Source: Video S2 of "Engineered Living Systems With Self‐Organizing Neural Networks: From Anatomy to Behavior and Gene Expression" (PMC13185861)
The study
The authors implant neural precursor cells from Xenopus laevis embryos into ectodermal explants (animal caps), which heal into small self-moving constructs driven by cilia. They call these neurobots and examine their anatomy, movement and gene expression.

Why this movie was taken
It is part of the calcium imaging of the implanted cells. Donor embryos were injected at the four-cell stage with mRNA for the calcium sensor GCaMP6s (brighter when calcium rises); the outer shell came from albino embryos, to make the signal easier to see. The neurobot had been flattened under a coverslip for 3 h the day after it was formed, to limit movement out of focus. It moved freely under a custom widefield fluorescence microscope with a fixed focal plane; the video was then registered in Fiji to remove its motion. Single greyscale panel. The example recording in the paper is 10 min at 5 frames per second; this file has only 152 frames, so its real frame interval is unsure. No clock or scale bar is visible in the frames seen.

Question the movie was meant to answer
Does the GCaMP6s fluorescence of the implanted cells change over time, and if so where and when?

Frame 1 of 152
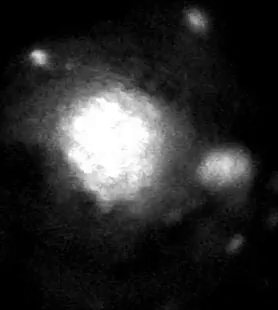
The neurobot is a ball of ciliated epidermis built around implanted neural precursors, and in this recording only the implant reports calcium. The precursors inherited GCaMP6s from injected donor embryos, while the albino ectodermal shell carries no sensor, so it shows only as a faint haze, probably light scattered from the implant. In Xenopus embryos, young neural cells produce spontaneous calcium transients as voltage-gated channels open or internal stores release, and such transients influence differentiation and transmitter choice. The shell's cilia beat without needing neurons, so swimming alone would not show that the implant is active. The movie asks whether these cells, a day or so after implantation, raise and lower their calcium, and whether they do so singly or together.

At the start, most of the labelled cells sit in one large, compact mass, with a smaller cluster beside it and a few isolated spots further out, probably single cells or small groups that separated from the main implant. The mass is bright enough to saturate at its core, so calcium changes there could be hidden; its rim and the outlying cells are more informative. Brightness in one frame combines sensor amount, cell thickness and calcium, so this is a baseline and not yet evidence of activity.

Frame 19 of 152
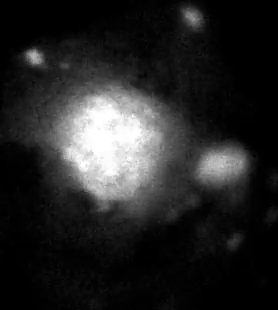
The elongated outlying cell beyond the satellite cluster gives the first clear calcium transient. It more than doubles its signal at frames 5 and 6, is back at its starting level by 7, rises again more slowly to a second peak at 11, and settles by 15. Calcium probably enters through voltage-gated channels or leaves internal stores in a burst, and pumps then clear it; the second rise suggests a smaller or less synchronised release. The satellite cluster stays level and the other isolated spots do not jump with it, so a shared change in lighting does not explain it. A brief movement of that one cell into focus is harder to exclude.

The main mass does something different: it dims gradually, and its saturated core shrinks and breaks up into mottled texture while its outline holds. This could be calcium settling after handling or the onset of illumination, but GCaMP bleaching would look the same, so I would not call it a calcium event. No sharp transient or wave crosses the mass, though brief events in the still-saturated core could be missed.

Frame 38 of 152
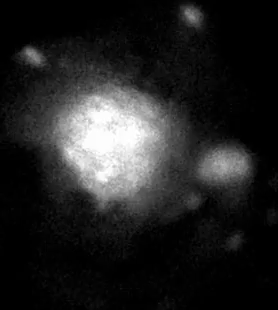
A single cell, or a very small group, lying between the main implant and the satellite cluster begins to produce repeated calcium transients. It is barely visible at first, starts to rise at frame 20, peaks at 24 at about three times its resting signal, falls back by 29, flares again at 35 and is dim by 38. Its neighbours do not follow: at the second flare the satellite cluster is about a quarter dimmer than at 28, so neither bleaching nor a shared brightness change explains it. Calcium probably enters through voltage-gated channels or leaves internal stores in brief bursts, then pumps clear it. The spot also looks sharper when bright, so local movement into focus is not excluded, and two flares do not establish a rhythm.

The main mass has a candidate event of its own. At frame 21 a compact patch on its flank facing away from the satellite brightens suddenly to near saturation, is partly down at 22 and is back by 23. A fast rise with a graded fall, restricted to one part of the mass while the satellite is unchanged, fits a local burst in a few neighbouring precursors. No wave travels on from it.

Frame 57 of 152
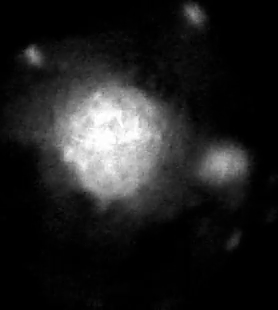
Two separate small cells raise their calcium in the same frame, the strongest single-cell activity so far. At 52 the elongated outlying cell beyond the satellite brightens about fourfold, as does a second small cell that was almost invisible, lying between the mass and the small cell that flared before. Both decay in steps through 53 and 54 and are near rest by 55. They do not touch, the cell between them stays dark and the other outlying spots do not change, so a shared light change is unlikely. They may answer a common signal or be linked by fine processes, but one coincidence could be chance.

The first small cell had its own longer episode before this. It flares at 41, stays raised from 44 to 47 and is dark by 51, so entry or store release was sustained or several bursts merged. The satellite brightens partly around 41 to 43, and one spot within it, perhaps a single cell, flashes at 51, a frame before the paired cells.

The main mass shows no matching event and keeps losing signal slowly, which bleaching or a slow calcium decline would both fit.

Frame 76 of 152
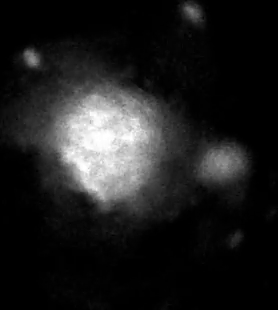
The flank of the main implant facing away from the satellite cluster raises its calcium late in this interval. Its signal is level, apart from small swings, until 75, then steps up by about a seventh at 76, when a bright band reaches down to the pointed tip of the mass. Neighbouring precursors there may be raising calcium together, perhaps through gap junctions or shared depolarisation. The neurobot spins as it swims, and brightness at the mass margin swings slightly with its orientation, most strongly on the opposite rim; the patches at 60 are within that swing, while the step at 76 is larger than the flank's usual swing. A single frame does not show whether it will last, and I would not call it a travelling wave.

The satellite cluster shows one brief local event: its end nearer the mass brightens at 59 and is largely back by 61, probably a burst in one or a few cells. This is a different spot from the one that flashed before, so more than one part of the cluster seems able to act alone.

The small cells beside the satellite are silent throughout and the far outlying spots change little, so their activity probably comes in irregular episodes separated by quiet periods.

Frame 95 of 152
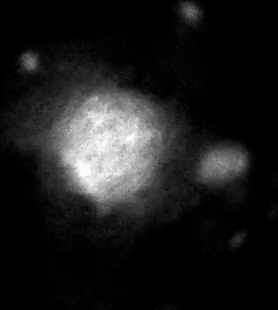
The main implant produces its clearest calcium event so far, and it has a visible starting place. At 83 a patch of precursors just inside the flank facing away from the satellite cluster brightens; by 84 much of that half saturates, and the event is fullest at 87. Tissue further from the flank, toward the satellite side, reaches half its rise about a frame later, so calcium release probably spreads from cell to cell, by gap junctions or shared depolarisation, too fast for these frames to follow as a wave. The signal then fades to 95, leaving a flank patch bright. A rise faster than the decay fits calcium entry or store release followed by clearance.

The small cell beside the satellite gives its strongest flare at 83, in the same frame as the first patch in the mass. It peaks at once and is almost down by 87, while the mass is still at its height, then rises weakly at 90. The two may share a trigger, but this cell's earlier flares had no such partner in the mass and their order within one frame is unknown.

The outlying cell beyond the satellite has a small transient peaking at 89. The satellite and other far spots barely change, which argues against a shared lighting change.

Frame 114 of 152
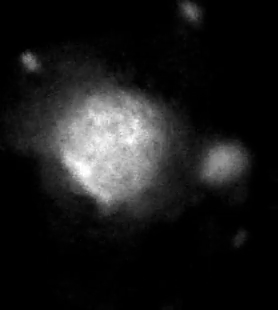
After its group event, the main implant returns to a quieter state and shows no second mass-wide rise. The flank patch facing away from the satellite cluster stays well above the level it had before the event, so its precursors have not settled along with the rest. They may be holding calcium raised or firing repeated bursts too close together for the sensor to resolve. The patch narrows by 108 and reaches toward the pointed tip again by 114.

The isolated spot on the side opposite the satellite now shows the largest change. It resolves into what may be two touching cells, and one of them brightens by about half from 104 to 112 before falling back by 115. A calcium rise held over several frames, or a string of bursts, in that one cell would fit. Another outlying spot stays level, so lighting is not the cause. However, the satellite also rises by about 15% over the same frames and becomes rounder and softer, so a slow tilt that shifts focus across the neurobot remains possible.

The small cells beside the satellite show no flare, so the coincidence with the mass event remains unrepeated.

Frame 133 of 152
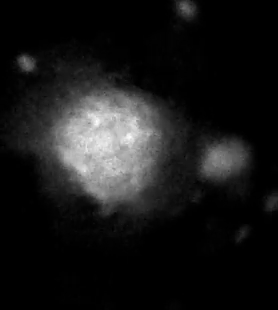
The flank precursors facing away from the satellite cluster finally let their calcium fall. Their patch fades stepwise from 114 to 127, withdraws from the pointed tip, and remains only a weak spot at 133, slightly below its level before the group event. Such a slow decline would fit pumps clearing a prolonged elevation, or repeated bursts becoming less frequent. The rest of the mass drops much less, so bleaching alone is unlikely, but slight rolling could still contribute, since the texture within the mass changes too. In the half nearer the satellite, a patch of precursors stands out around 119 to 124 and weakens by 133, a local fluctuation at most.

Beyond the satellite, an isolated cell switches on. It was faintly visible at the start, had faded almost to nothing by 131, and is bright at 132 and 133. It lies at the limit of this registered view, but the unregistered recording shows the whole cell inside the field before and after, so it did not simply come into view; a focus shift is still possible.

The small cell beside the satellite flickers weakly from 128 to 132, far below its earlier flares.

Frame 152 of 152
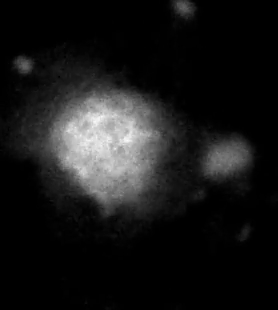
The satellite cluster now produces its own group calcium event, the clearest outside the main implant. It rises slightly by 134 to 136, about half of it brightens at 137, it doubles across nearly its whole width at 138, and it is back near baseline by 141. The main mass shows no matching surge, and the far outlying spots hold steady, so neither a lighting change nor a neurobot-wide tilt explains it well; a brief local focus shift is less easily excluded. The cluster's cells probably share depolarisation or gap junctions, with calcium entering or leaving stores and then being cleared. Since the satellite barely changed during the mass's event at 83 to 87, the two groups seem able to fire independently.

In the main mass, one compact spot on the flank facing away from the satellite brightens at 146, peaks at 147 and has largely faded by 150. This is the same region that took part in the group event, so these precursors can act again on a small scale.

The isolated cell beyond the satellite peaks at 134 and fades over about seven frames, the slow fall of a calcium transient. The small cell beside the satellite is only faintly visible.

Overall, the movie supports irregular, local calcium activity, in single cells or neighbouring groups, without a proven rhythm.

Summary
The neurobot is a ciliated epidermal shell around implanted neural precursors, and only the precursors carry GCaMP6s. They sit in one main mass, a satellite cluster and several isolated spots. When calcium enters through channels or leaves stores, the sensor brightens; pumps then restore the baseline. Times are frame numbers because the real interval is unsure.

The mass dims by nearly a third from 1 to 152, probably partly through bleaching. Against that decline, an outlying cell beyond the satellite flashes at 5–6, 8–13 and 52–54, and weakly at 89. A small cell beside the satellite flares at 24, 35 and 41–47, and most strongly at 83. A second small cell flashes once, at 52, together with the outlying cell. The mass's far flank flashes at 21, steps up at 76, and at 83 starts an event that spreads through much of the mass, peaks at 87 and fades by 95; the flank stays raised until about 114 and a spot there flashes again at 147. Parts of the satellite flash at 51 and 59, and the whole cluster fires at 137–140, peaking at 138. Another isolated cell switches on at 132.

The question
Yes, with limits. Fluorescence changes locally and irregularly. The best evidence is the isolated cells (5–13, 24–47, 52, 83, 132), the mass event (83–95) and the satellite event (137–140). Other spots stay steady during these, so shared lighting does not explain them, and rises cannot come from bleaching. The unregistered recording of the same neurobot shows it turning by more than a third of a revolution per frame, yet the flashes stay with their cells as they decay, so they are not bright places in the field. Smaller changes at the mass margin are weaker, because brightness there swings by a few percent with orientation; the slow rise of one isolated spot at 104–112 could be tilt.

The lack of a calcium-insensitive reference leaves local focus shifts open, and early saturation could hide events in the core. Such fast turning suggests that frames are seconds apart, so brief events could fall between them. The movie cannot give durations in seconds, show a rhythm or identify the signalling cells as neurons. In Xenopus epidermis, developing multiciliated cells also show GCaMP6s bursts [PMC11942550], so any non-neural donor cells could contribute.

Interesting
1. Some cells fire together and others do not. Two separate cells flash at 52; the small cell and the mass start together at 83; the satellite barely joins the mass event, and the mass does not join at 138. Links may be selective, perhaps through fine processes or gap junctions. Confidence is low, with one event each. Longer, faster recordings with a gap-junction blocker, plus tracing of neurites, would test this.

2. The mass event begins near the far flank and reaches tissue across the mass about a frame later. It may spread from cell to cell. Confidence is moderate for the starting place and low for the mechanism, because the rise spans only a few frames. Imaging at the full frame rate would show whether it is a wave.

3. The flank is repeatedly active (21, 76, 83–114, 147). Contact with the shell, or coverslip flattening, might make precursors there more excitable. Confidence is moderate that the region is active and low on why. Imaging immobilised, unflattened neurobots with a calcium-insensitive red protein and a shell marker would help, followed by staining for neuronal markers.

